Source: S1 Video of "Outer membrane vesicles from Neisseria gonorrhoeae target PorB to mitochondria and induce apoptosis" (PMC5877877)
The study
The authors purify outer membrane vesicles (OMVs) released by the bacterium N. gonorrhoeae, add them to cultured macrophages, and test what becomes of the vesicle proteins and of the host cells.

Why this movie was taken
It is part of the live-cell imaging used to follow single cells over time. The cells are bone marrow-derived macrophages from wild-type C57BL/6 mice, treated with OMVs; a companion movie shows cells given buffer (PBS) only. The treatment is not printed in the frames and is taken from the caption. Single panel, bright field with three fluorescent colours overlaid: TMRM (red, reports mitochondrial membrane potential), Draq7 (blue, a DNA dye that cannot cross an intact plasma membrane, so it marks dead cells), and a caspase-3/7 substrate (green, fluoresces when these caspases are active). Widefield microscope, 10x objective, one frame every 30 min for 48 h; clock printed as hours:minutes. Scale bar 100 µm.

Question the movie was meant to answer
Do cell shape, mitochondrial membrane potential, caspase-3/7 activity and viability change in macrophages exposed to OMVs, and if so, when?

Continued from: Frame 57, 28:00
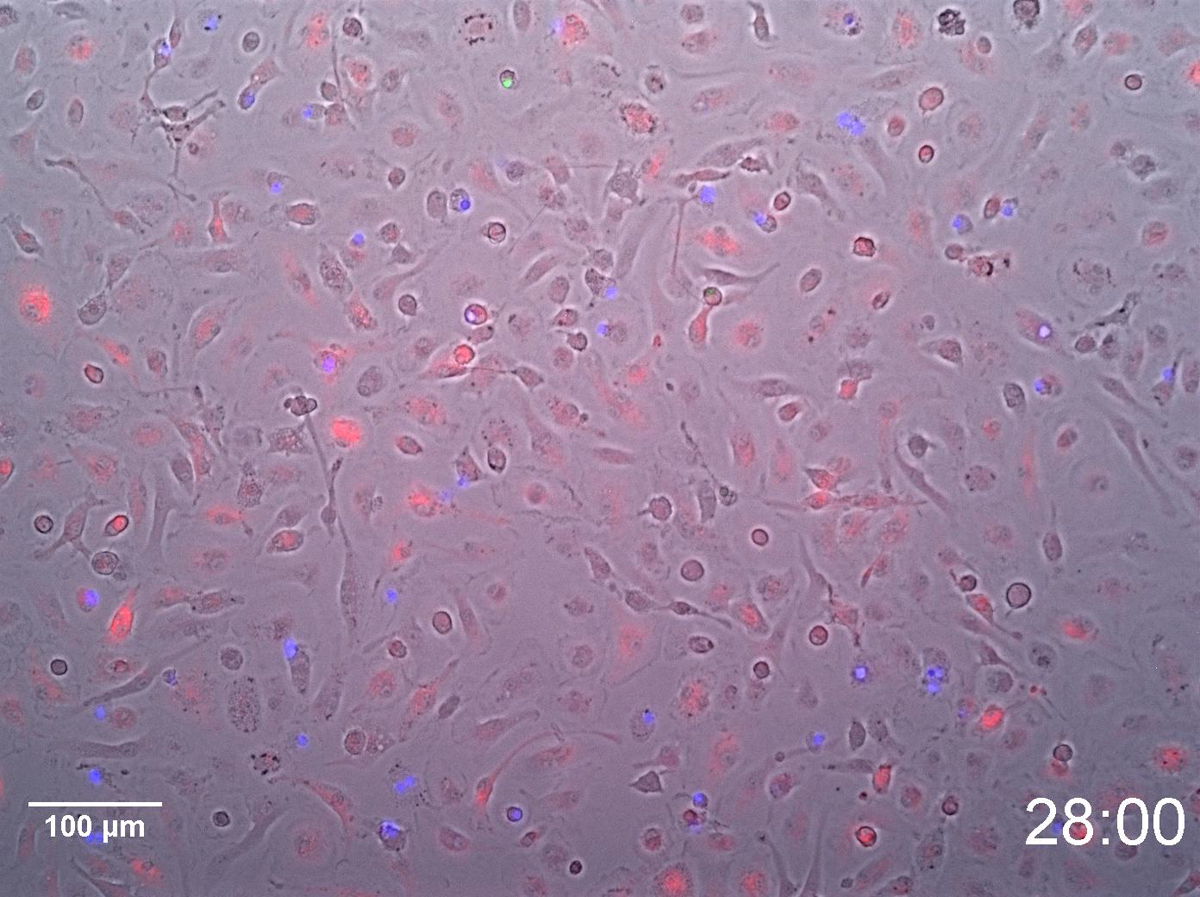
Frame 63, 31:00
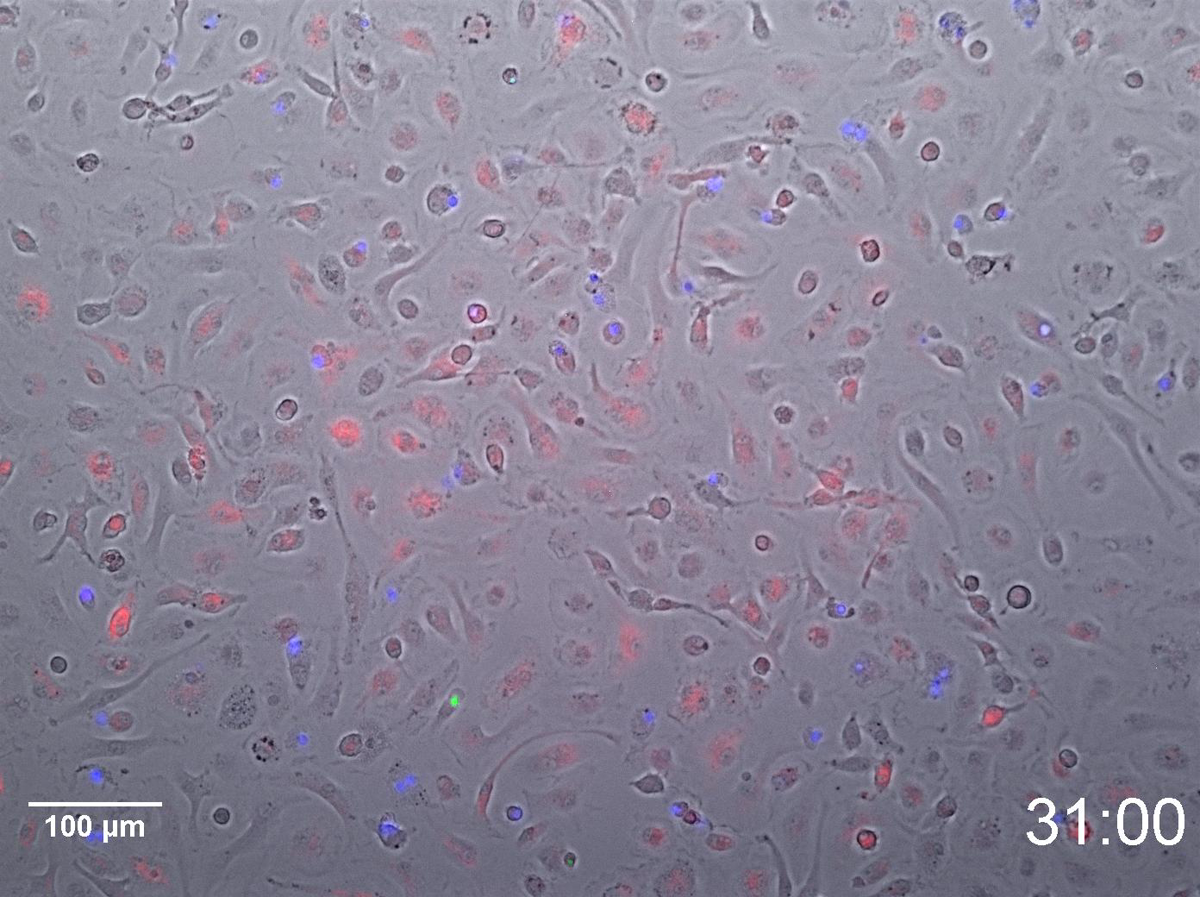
Macrophages are now completing the executioner phase very quickly, and several die close together in time: five cells become caspase-3/7-positive at 30:00–30:30. One central cell contracts, is lumpy by 29:00, fitting apoptotic blebbing, flashes caspase-positive at 30:00 and admits Draq7 by 30:30 as the caspase signal vanishes. A neighbour contracts by 29:00 and is Draq7-positive by 30:00 with at most a trace of caspase signal. The faintly positive cell right of centre at 28:00 takes up Draq7 by 28:30, and two others, at the top left and right of centre, go from a faint caspase signal at 30:30 to Draq7 at 31:00. Half-hour sampling can therefore miss a caspase pulse, so Draq7 gain without one does not prove lysis. A lower-central cell has been caspase-positive since 30:00, and another near the bottom since 30:30, both without Draq7.

The lumpy upper-right cell, which lost its TMRM about eight hours earlier, admits Draq7 at 31:00 without a visible caspase signal, so its mitochondrial collapse did end in membrane failure, slowly. The long-lived caspase signal of the top cell fades over 29–31 h.

Draq7-positive bodies rise from about 40 to 47. TMRM looks weaker widely, but the background dimmed too, so this does not establish population-wide depolarisation; most macrophages remain attached.

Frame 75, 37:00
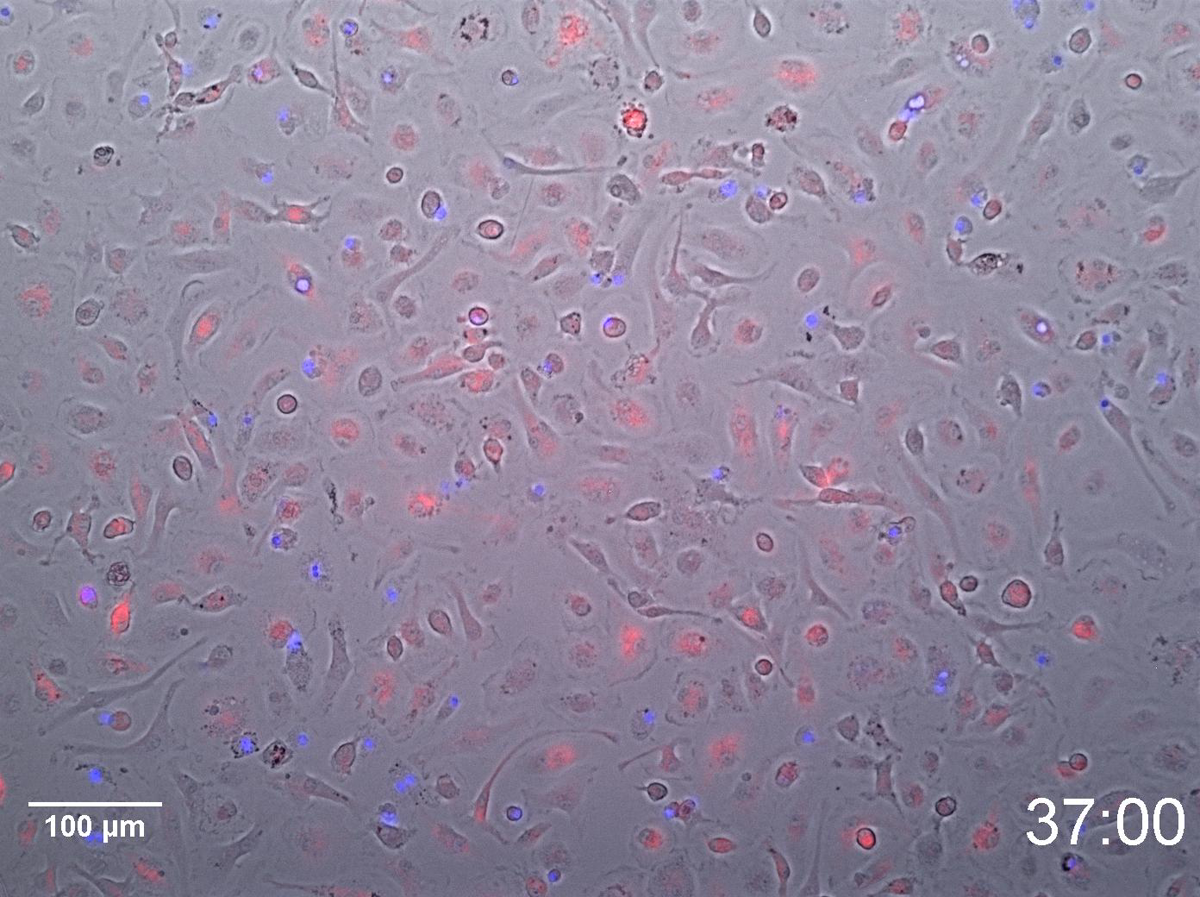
Macrophages are dying faster than before: Draq7-positive bodies rise from about 47 to 65 in six hours. A rounded cell right of upper centre still holds TMRM at 31:30, is strongly caspase-3/7-positive at 32:00 and admits Draq7 by 32:30. Mitochondrial loss therefore need not precede caspase activation by hours. A dark, rounded cell right of centre, already dim in TMRM, follows the same caspase schedule, but its Draq7 body then stays over a spread, TMRM-positive macrophage through 37:00. This supports efferocytosis, though simple overlap remains possible. The top cell, caspase-positive for about 18 h, finally admits Draq7 by 32:30.

Other deaths show different forms. A long, granular, TMRM-poor cell at the left lights up in two nuclei at 34:00 and is Draq7-positive by 34:30 without rounding. A lower-left-of-centre cell instead blebs by 34:00 while TMRM-positive, dims by 35:30, is caspase-positive at 36:30 and Draq7-positive by 37:00. A flat cell carrying dark clumps leaves a round, Draq7-positive nucleus at 34:00 without a visible caspase pulse, so its death mode is unclear. By 37:00 no caspase signal is evident.

At the upper centre, a granular cell contracts between 36:30 and 37:00 into a TMRM-bright body ringed by bleb-like fragments, probably early apoptosis with polarised mitochondria. Patchy TMRM elsewhere argues against lasting population-wide depolarisation.

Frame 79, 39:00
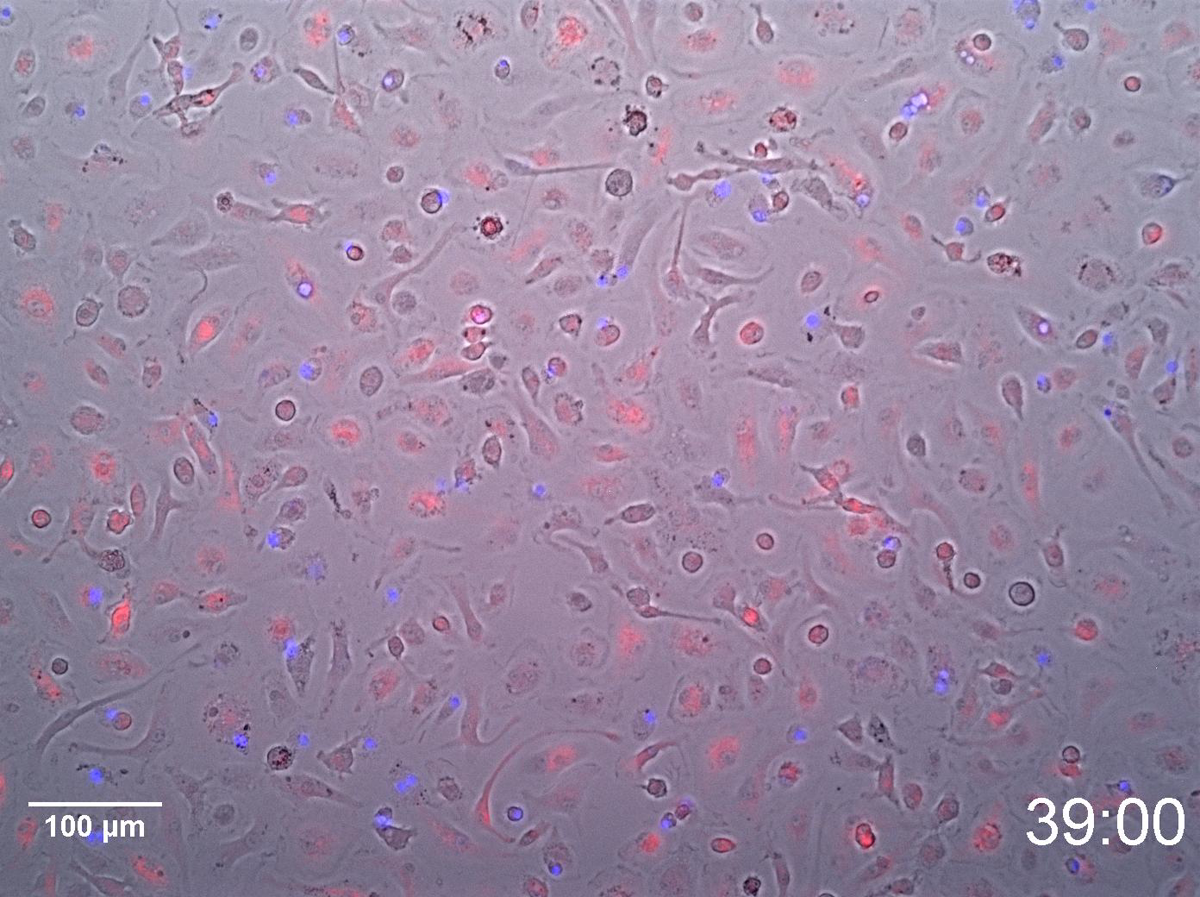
Macrophages are still dying singly, and two now share an early sequence in which the cell contracts and blebs while its mitochondria still hold charge. The blebbing upper-centre cell dims steadily from 37:30 and has lost its TMRM by 38:30–39:00, with neither death marker yet. That supports early apoptosis in which depolarisation follows contraction. A smooth oval neighbour shrinks and blebs by 38:00, then brightens with TMRM at 38:30, probably because contraction packs its mitochondria together.

A rounded cell at the lower right also loses TMRM without a death marker, so its fate is open. At the upper left, a small cell is caspase-3/7-positive only at 38:00 and is Draq7-positive by 39:00, another brief execution.

Near the centre, a Draq7 body that lay over a rounded TMRM-positive macrophage now sits at its edge. It is probably an attached corpse, so overlap alone does not prove engulfment. Most survivors remain attached with patchy TMRM.

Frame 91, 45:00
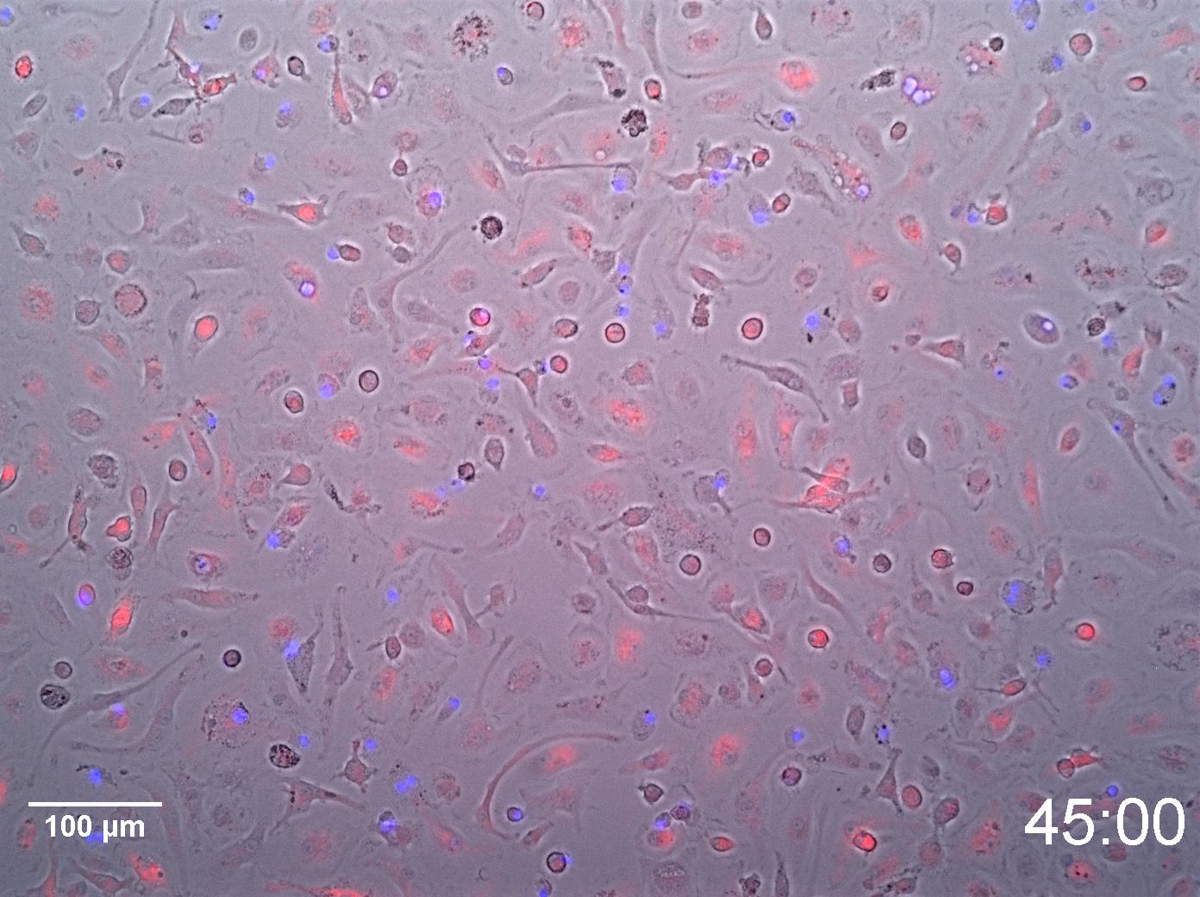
Macrophages keep dying singly and by apparently different routes, while most stay attached and TMRM-positive. A granular upper-centre cell, polarised at 39:00, still holds more than half of its TMRM at 43:30. It loses the rest as caspase-3/7 activates at 44:00, and it admits Draq7 by 44:30. There, mitochondrial collapse and execution fall within the same half hour. A dark lower-right cell is caspase-positive at 40:00 and Draq7-positive by 40:30. A cell at the left that contracted at 38:00 follows at 40:30 and 41:00.

Two large, smooth, rounded cells with little TMRM instead lose their crisp outlines and admit Draq7 without an evident caspase phase: one at the upper centre by 39:30, and the lower-right cell that lost TMRM earlier by 40:30. Both flatten into pale, granular ghosts, which probably reflects lysis, although a brief pulse could be missed. The dark granular cell at the right, unmarked since about 22:00, admits Draq7 at 40:00; its signal fades within about three hours, so Draq7 counts lose some of the dead.

The blebbing cell noted at 38:30–39:00 stays dark and unmarked, and its neighbour also loses TMRM by 40:00 without a marker through 45:00. My "early apoptosis" reading is therefore unproven: they may be stalled or dying without detectable caspase activity. A branched central cell abruptly crumples between 44:00 and 44:30, still unmarked.

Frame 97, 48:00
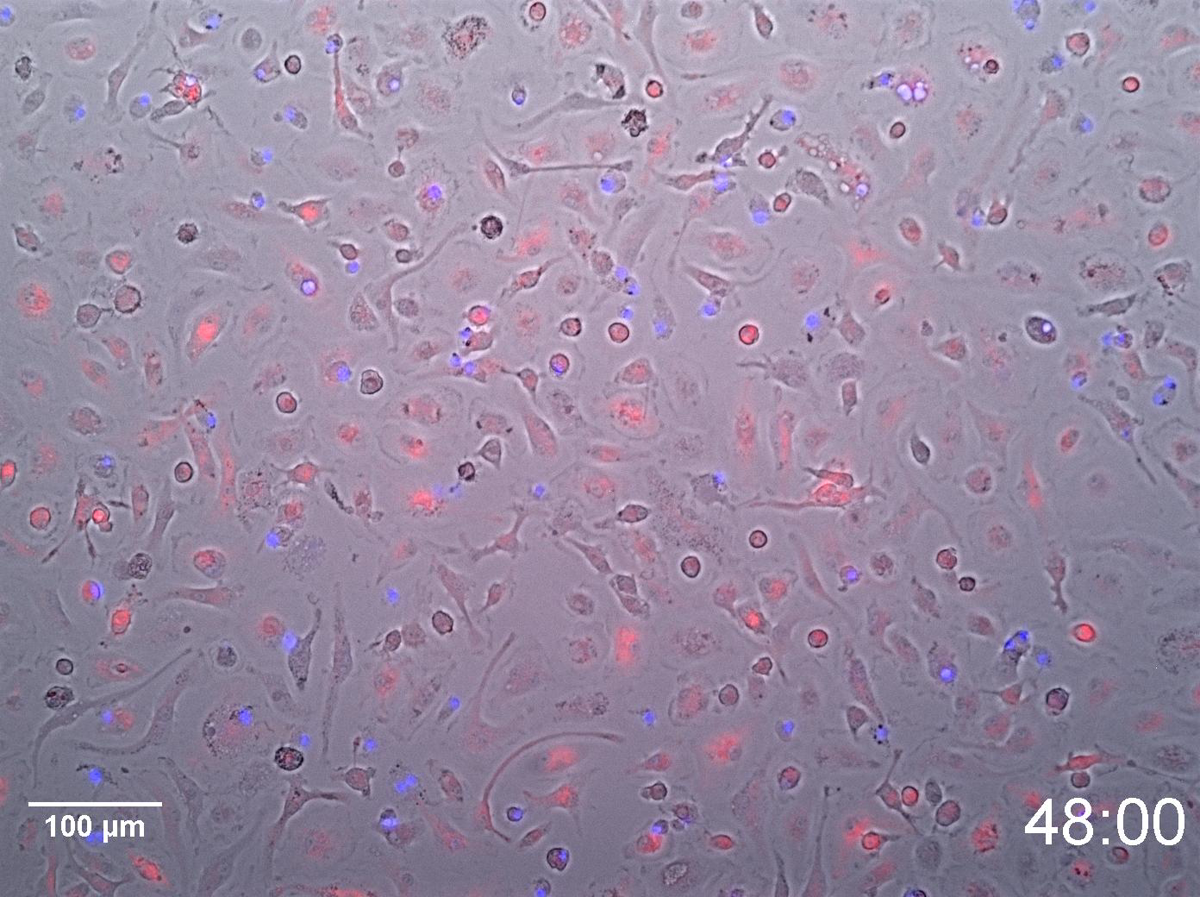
Macrophages die in a brief cluster here, while most of the population stays attached with patchy TMRM at the end of the 48 h recording. Five cells become caspase-3/7-positive between 45:30 and 46:00. The central cell that crumpled at 44:30 is positive at 45:30 and admits Draq7 by 46:00, so its collapse was apoptotic and preceded detectable caspase activity. A left-hand cell that lost its TMRM by about 44:00 has the same timing. A lumpy upper-right cell, a dark right-hand cell and a rounded cell near the bottom show caspase signals of half an hour to an hour and admit Draq7 by 46:30–47:00. By 48:00 no caspase signal is evident, so an endpoint image would miss this burst.

Near the centre, a rounded, TMRM-positive macrophage has a Draq7 corpse at its edge, then overlapping it from about 46:30 through 48:00. The corpse is that of the central cell that flashed caspase-positive at 30:00, and it has slid over this macrophage and off again several times since 32 h, so surface attachment is at least as likely as engulfment. Two dark, lumpy upper-centre cells remain unmarked, so shape change and TMRM loss still do not guarantee prompt execution.

This movie shows asynchronous death without lasting population-wide depolarisation; attributing any excess to OMVs requires the PBS comparison.

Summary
Mouse macrophages exposed to gonococcal OMVs died one at a time or in small bursts over 48 h, while most stayed attached, changed shape and kept some TMRM. At 00:00 most cells held mitochondrial charge and only about 13 nuclei admitted Draq7. TMRM contrast fell to less than half by 9–12 h and had largely recovered by 28:00, so the population did not collapse. In the clearest deaths, a macrophage rounded or blebbed, lost TMRM, activated caspase-3/7 and then admitted Draq7. About 35 cells became visibly caspase-positive, with bursts at 30:00–30:30 and 45:30–46:00. Early caspase phases often lasted 1–3.5 h; after 24 h most were caught in only one frame. Other cells, some flat or swollen, gained Draq7 with no caspase signal seen, through lysis or a missed pulse. Draq7-positive bodies reached about 25 by 14:00, 40 by 28:00, 65 by 37:00 and 77 by 48:00, roughly a six-fold rise. Some Draq7 nuclei faded and survivors probably removed others, so these counts understate deaths.

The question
Largely answered for timing, only partly for cause. Individual cells change in all four respects. Many settle and spread by 06:00, and dying cells round, bleb or crumple. TMRM falls hours before caspase activation in some cells (2–8 h; 17–20 h), but others hold it until the last half hour (31:30–32:00; 43:30–44:00). Caspase pulses occur from 2:30 to 46:30, and Draq7 accumulates fastest after about 28 h. In the PBS movie, Draq7-positive bodies rise only from about 10 to 17, about a dozen cells become caspase-positive, and TMRM contrast shows no dip at 9–12 h. Loss of sharpness is too small to explain the dip, and its recovery argues against bleaching alone. In epithelial cells, gonococcal OMVs lower mitochondrial potential through the porin PorB [PMC10891091], so a transient vesicle effect is plausible here. The comparison supports OMV-linked death, but it rests on one field each; replicates are needed, and nothing here reports the mechanism.

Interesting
1. Some Draq7 bodies stay with living macrophages. One at the right lies over a spread cell from 10:00 to 48:00, and a vacuolated, TMRM-positive cell at the upper right carries several from about 41:00. Survivors are probably eating corpses. Confidence is moderate, since a corpse near the centre repeatedly slid on and off its neighbour. Confocal imaging with pH-sensitive corpse labels and cytochalasin D would test this.

2. Caspase duration varies greatly. The top cell stayed caspase-positive from 12:30 to about 30:30 and admitted Draq7 only by 32:30, while many later cells took half an hour. A PBS cell was also positive for about ten hours, so slow execution is not specific to OMVs. Inhibitor proteins may slow execution, or the membrane may resist rupture, which after apoptosis depends on NINJ1 in macrophages [PMC9754625]. Confidence is high in the variation, low in the cause. Five-minute imaging with XIAP or NINJ1 loss would help.

3. Dark, lumpy, TMRM-poor macrophages can persist unmarked for hours. One at the upper right admitted Draq7 at 31:00, about eight hours after collapsing and with no caspase signal seen; two at the upper centre were still unmarked at 48:00. They could be stalled after mitochondrial failure or dying without caspase-3/7. Confidence is moderate for persistence, low for mechanism. Dye washout with re-adhesion, annexin V, cytochrome c imaging and caspase inhibition would separate these.

